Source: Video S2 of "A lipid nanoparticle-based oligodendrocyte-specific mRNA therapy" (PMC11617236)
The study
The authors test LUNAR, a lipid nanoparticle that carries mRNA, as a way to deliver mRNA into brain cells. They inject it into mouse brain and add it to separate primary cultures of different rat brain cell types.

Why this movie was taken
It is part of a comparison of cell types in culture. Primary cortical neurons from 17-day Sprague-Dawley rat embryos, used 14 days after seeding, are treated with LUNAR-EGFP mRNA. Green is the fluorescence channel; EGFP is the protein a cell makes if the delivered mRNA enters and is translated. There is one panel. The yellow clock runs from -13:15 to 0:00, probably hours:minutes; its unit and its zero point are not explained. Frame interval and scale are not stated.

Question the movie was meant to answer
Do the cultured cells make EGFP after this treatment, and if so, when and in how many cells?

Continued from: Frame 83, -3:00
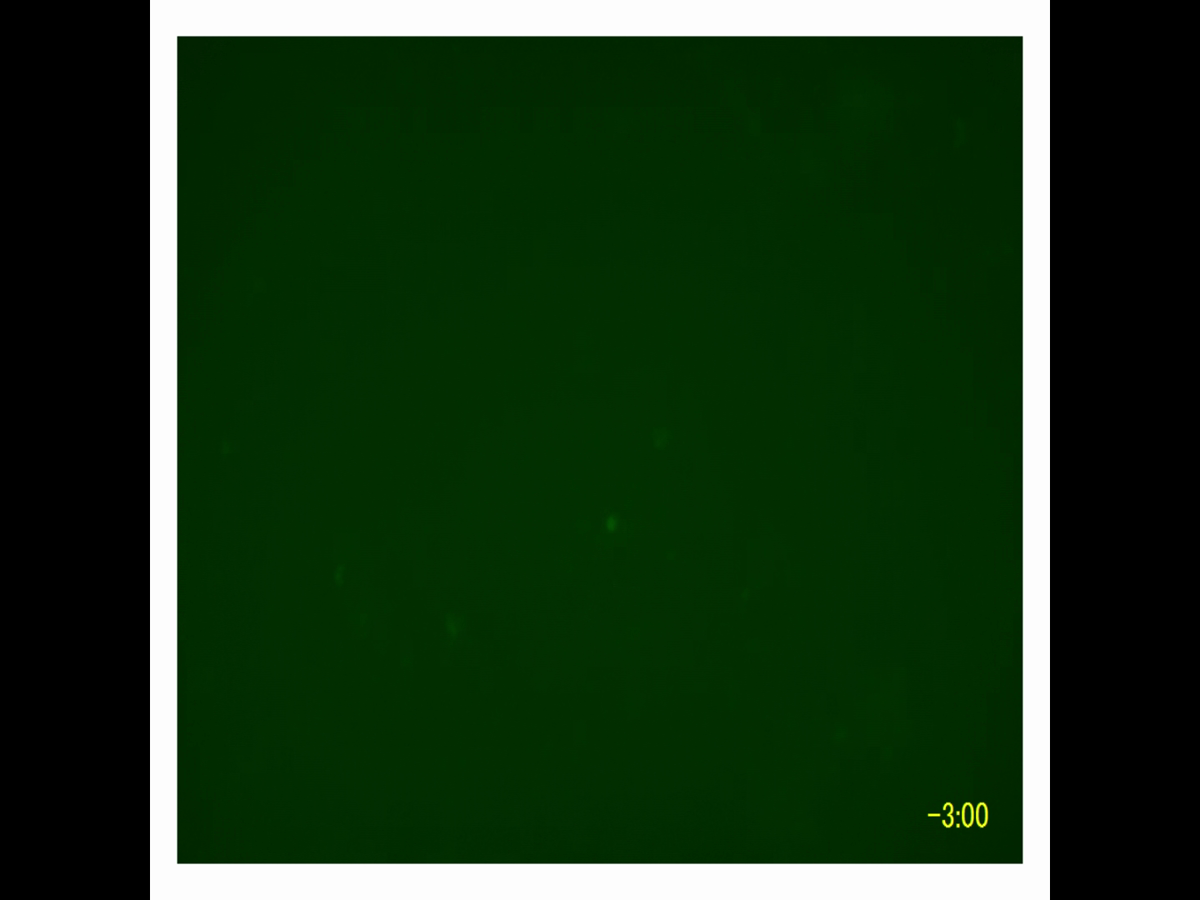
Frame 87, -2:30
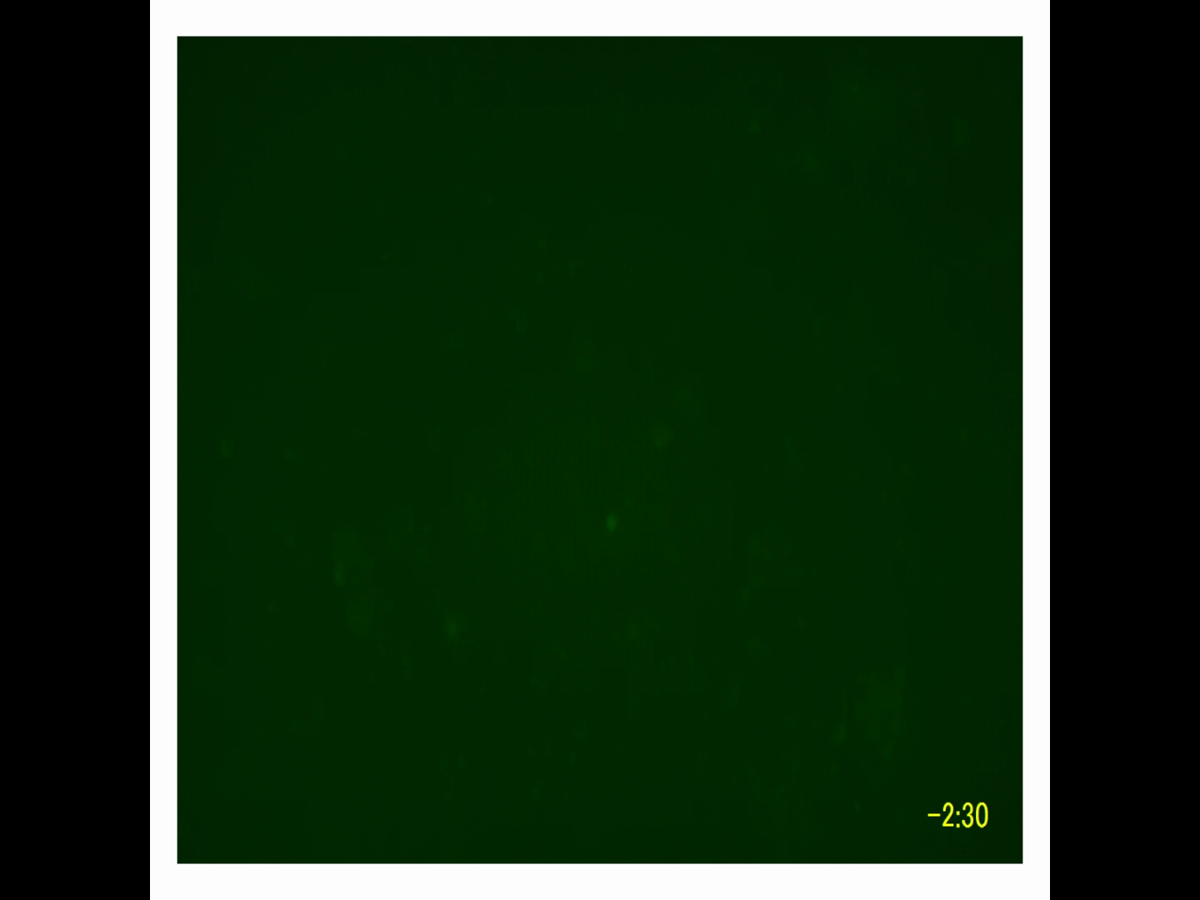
The cells show no clear new EGFP synthesis over this interval. The haze falls, mostly in one step by -2:45, yet the three fainter companions keep most or all of their signal above it. A drop in illumination would dim them in proportion, so the haze has probably weakened on its own, although so sudden a step fits poorly with gradual bleaching of the medium. Only the central cell is clearly dimmer, by about a fifth. With its companions holding, this could be a small tilt or focus change in a cell that has moved before, or some loss of EGFP; two time points cannot decide.

Against the darker background, broad, weak patches become easier to see toward the lower right and beside the farther lower-left companion. The lower-right cluster has been present for hours at a similar or slightly lower strength and hardly grows from -2:45 to -2:30, so it was probably unmasked rather than newly made. It is wider than the compact central signal, so it could be a clump of somata, a flat glial cell or autofluorescent material. Slow expression in several cells remains possible, and continued brightening at a steady haze would support it.

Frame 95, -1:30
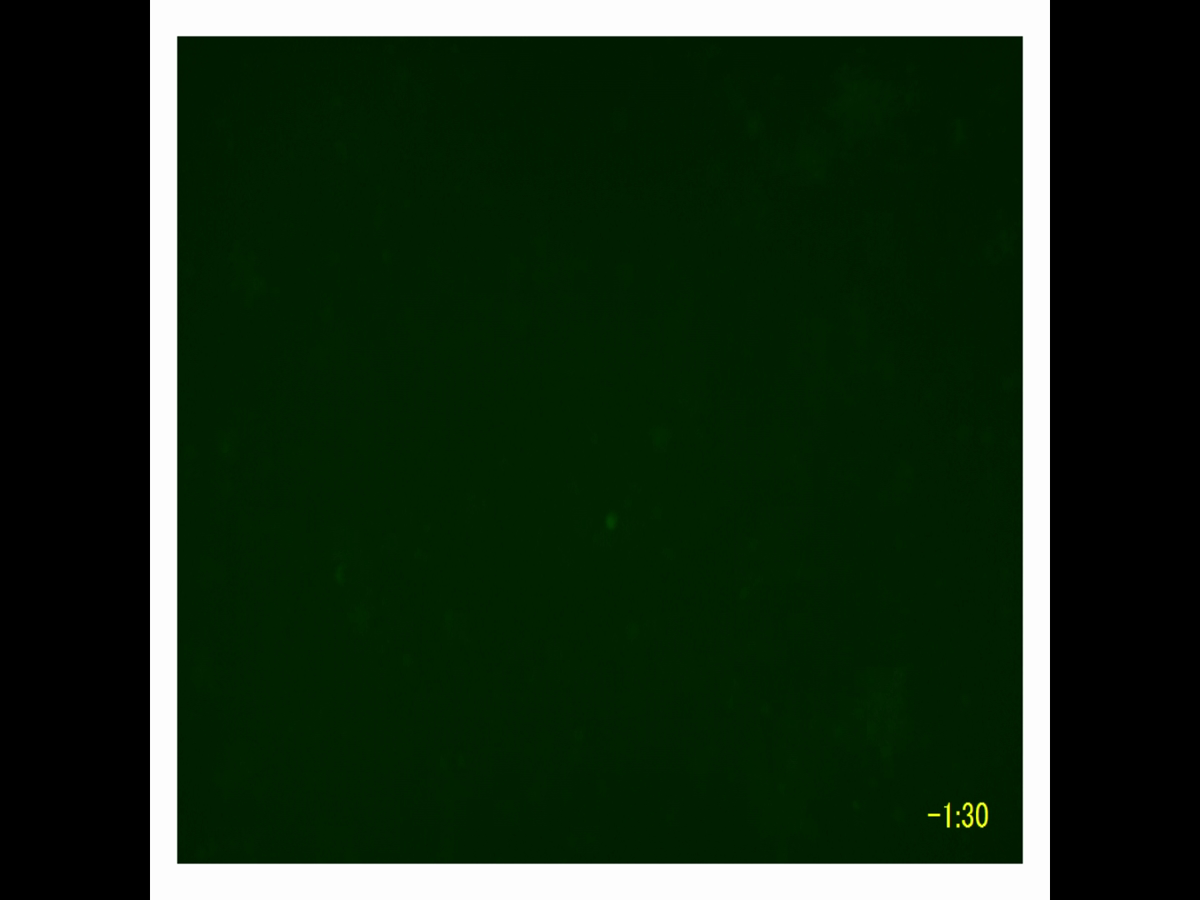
A second probably expressing cell is lost, and no other cell clearly gains lasting EGFP. The nearer companion to the lower left of the central cell is at its clearest at -2:00; by -1:45 its compact core has gone, and only a dim, wider halo remains at -1:30. The central cell regains its earlier strength, and the farther lower-left and upper-right companions remain detectable, so the falling haze cannot explain the loss. A quarter of an hour, if the clock reads hours and minutes, is far too short for normal EGFP turnover. The cell probably detached, or its membrane failed and let soluble EGFP out; moving out of focus is less likely, because the halo stays where it was. This repeats the abrupt loss seen near -5:15.

Many small, weak spots become clearer together at -2:00 and less clear together by -1:45. Separate cells would not make and lose EGFP in step, so this is a change in image quality or focus. In the sharper view the broad lower-right patch resolves into several small spots, which favours a cluster of somata or other small bodies over one flat glial cell. Its signal over its surroundings then holds, so EGFP synthesis there remains unproven.

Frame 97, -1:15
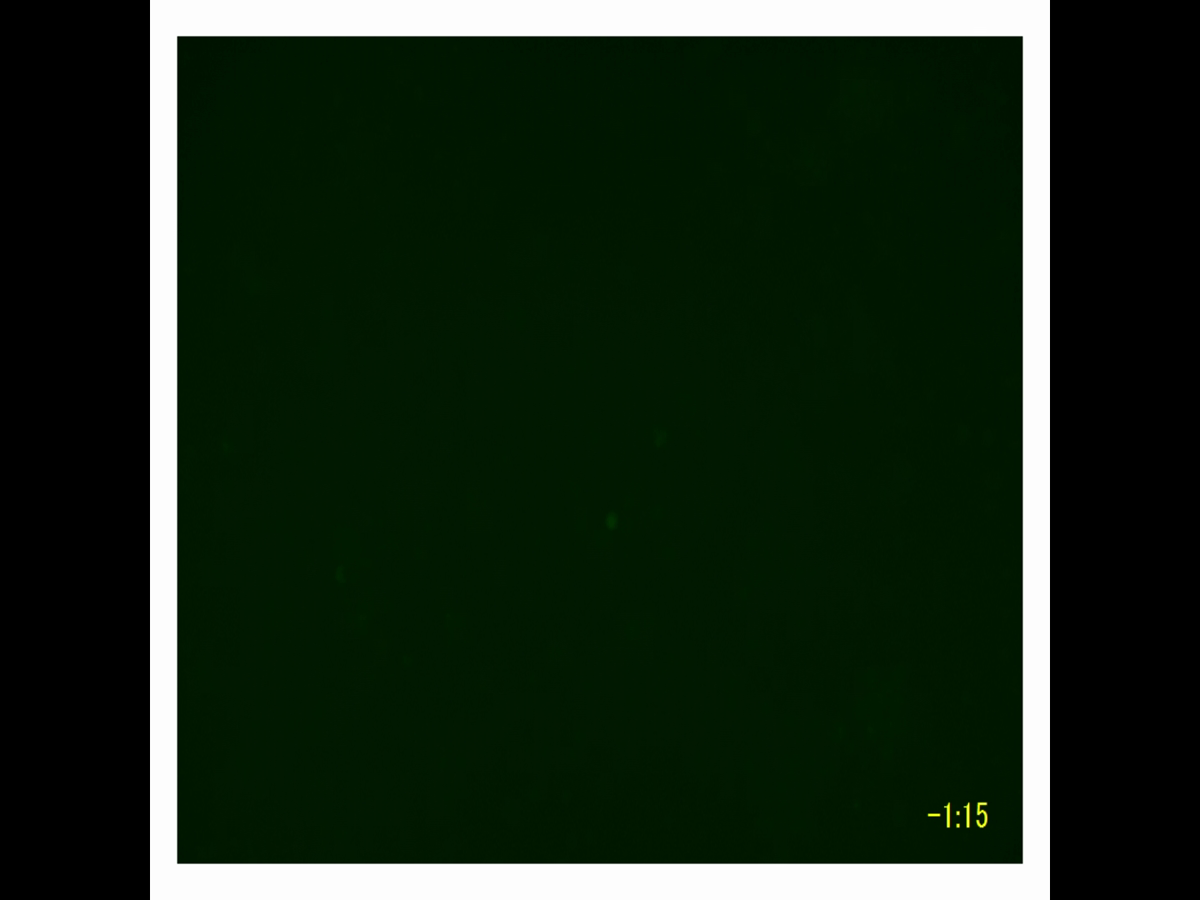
The cells show no sign of new EGFP synthesis, and most of the sudden darkening by -1:15 is loss of haze rather than loss of EGFP. The haze drops by about a quarter. Above it, the farther lower-left and upper-right companions keep roughly nine tenths of their signal, and the central cell about four fifths. Separate cells would not lose a stable protein together in a quarter hour, if the clock reads hours and minutes. A modest cut in illumination may contribute to this one step, but it cannot account for the long fall in haze, which has more than halved since -6:00 while the central cell has lost much less.

The central cell and those two companions still stand out in the same places, which fits attached cells holding fluorescence gained earlier. The broad patches sink almost into the background together, probably because faint detail is also smoothed in this image, so they remain unproven as expressing cells. The core of the companion lost at -1:45 does not return.

Detectable EGFP thus remains confined to a few weak cells, and two of the probable ones have already vanished.

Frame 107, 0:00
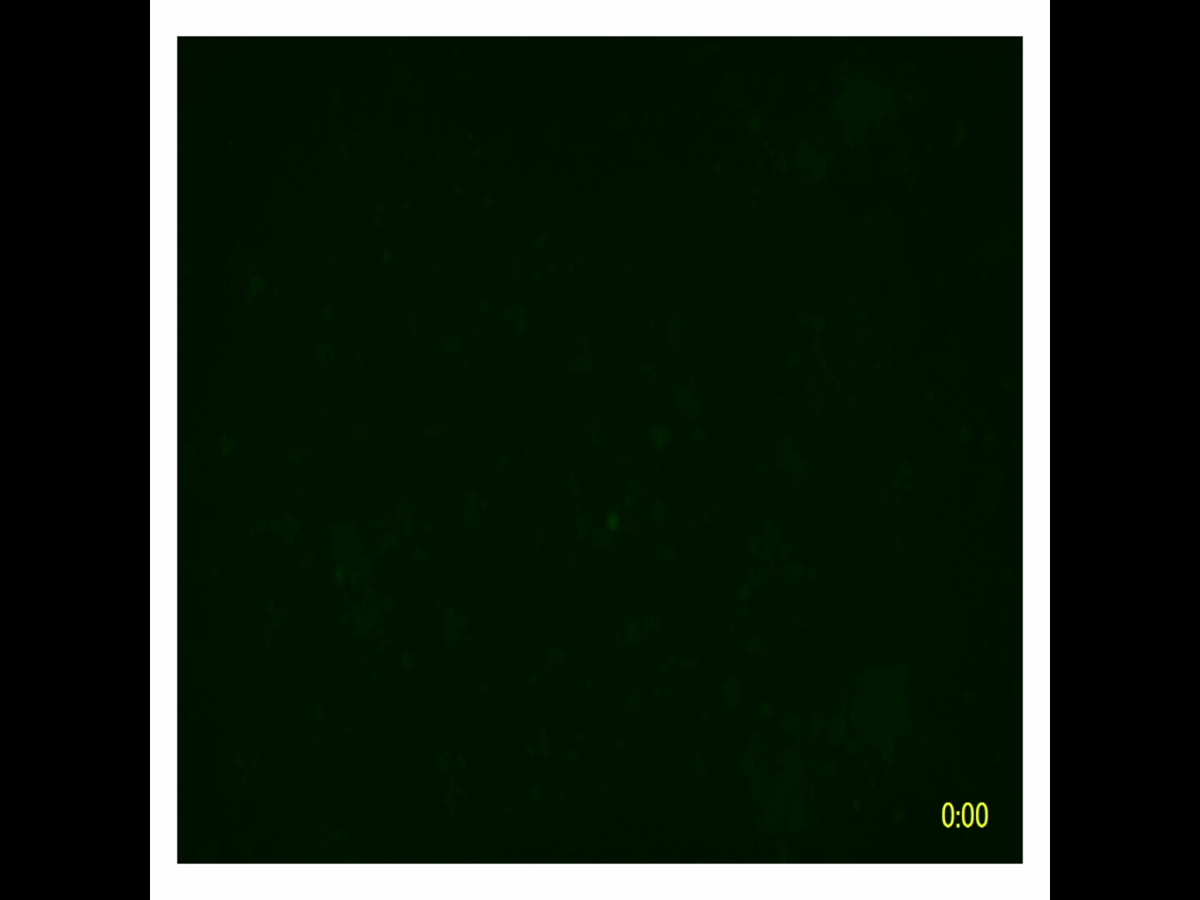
The culture now shows weak fluorescence in many places, but this is more likely unmasking than a burst of EGFP synthesis. From -0:30 to 0:00 the haze falls and small spots and broad patches emerge nearly together across the culture, while the central cell stays about as bright. Separate cells would rarely begin translation in such step, and most of the clearer spots were already visible at the same sites at -2:00, before fading together. The spots are probably somata or small clusters holding little EGFP or only autofluorescent flavins and lipofuscin; slow expression in many cells remains possible. No neurite can be traced now.

The central cell and two of its companions still hold their signal. The companion lost at -1:45 has not recovered: what is visible at its site is a broad, dim patch like its neighbours, not the bright core, so detachment or death remains the best reading.

The meaning of zero is still unexplained. The companion movie counts the same span upward from 0:00 to 13:15 in the same quarter-unit steps, so this clock probably just counts back from the last time point, and zero is unlikely to mark particle addition.

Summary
LUNAR particles should bring EGFP mRNA into cells by endocytosis. mRNA that escapes the endosome is translated in the cytoplasm, so even non-dividing neurons could make EGFP without nuclear entry. The movie shows only fluorescence, not uptake or escape.

At -13:15 the culture, probably cortical neurons, shows only haze and a few faint, standing spots that are probably autofluorescent. A compact cell near the centre becomes detectable at about -10:30, is clear at -9:30, briefly shows a short process near -9:00, and brightens until about -8:00. It then stays nearly flat, apart from short dips. Between about -10 and -6:00 several weaker cells also brighten in place while the haze is nearly steady, so their gain is real. One of them vanishes abruptly between -5:30 and -5:15 and another between -2:00 and -1:45, probably by death or detachment. The haze falls from about -5 onward while the surviving cells keep most of their signal. Many weak spots then appear, at -2:00 and especially at 0:00, moving in step and therefore probably unmasked rather than newly expressing.

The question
A few cells probably make EGFP, weakly. The central cell is the best candidate, and four or five fainter ones also rise at sites that were dark at -13:15; no untreated control is shown, so rising autofluorescence cannot be ruled out. The first signal appears about 2.75 clock units, probably hours, after filming starts, and the others mostly follow one to two units later. The companion movie, probably oligodendrocytes, runs for the same time from 0:00 to 13:15. There, cells also become detectable after roughly three to seven units, but several dozen bright sources are present and most are still brightening at the end. If exposure and imaging were comparable, productive delivery is far rarer and weaker here, which fits neurons being the poorer target. A fraction cannot be given, because unlabelled cells are invisible. Zero probably marks the last time point rather than treatment, but the delay between treatment and the first frame is not stated.

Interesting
1. The central cell does nearly all its brightening in about 2.5 clock units and then stops, whereas bright cells in the companion movie typically rise over about seven. In other cells delivered mRNA decays at about 6% per hour, a half-life of some 11 hours (PMC4169511), so ordinary mRNA decay seems too slow to explain the stop. The cell shifts and loses sight of its short process soon afterwards, so it may be stressed or dying. I am confident of the early stop, not of its cause. A viability dye, and EGFP mRNA compared with non-coding mRNA, would separate these.

2. Two of the brightening cells disappear within one 15-minute step, one after rounding up. Cell death or detachment is likely, since EGFP turnover is far slower. Whether LUNAR harms these cells or fragile cells take up more of it is unknown. Propidium iodide during filming, with empty-particle and untreated wells, would test this; MAP2, GFAP and Iba1 staining would show whether the expressing cells are neurons at all.

3. The haze falls by almost two thirds while the surviving cells keep most of their signal, so weaker illumination alone is not the cause. Bleaching or uptake of a fluorescent medium component such as riboflavin is a guess. Cell-free wells imaged under fixed settings would test it, and spectral imaging with anti-EGFP staining would show whether the many weak spots at 0:00 contain EGFP.

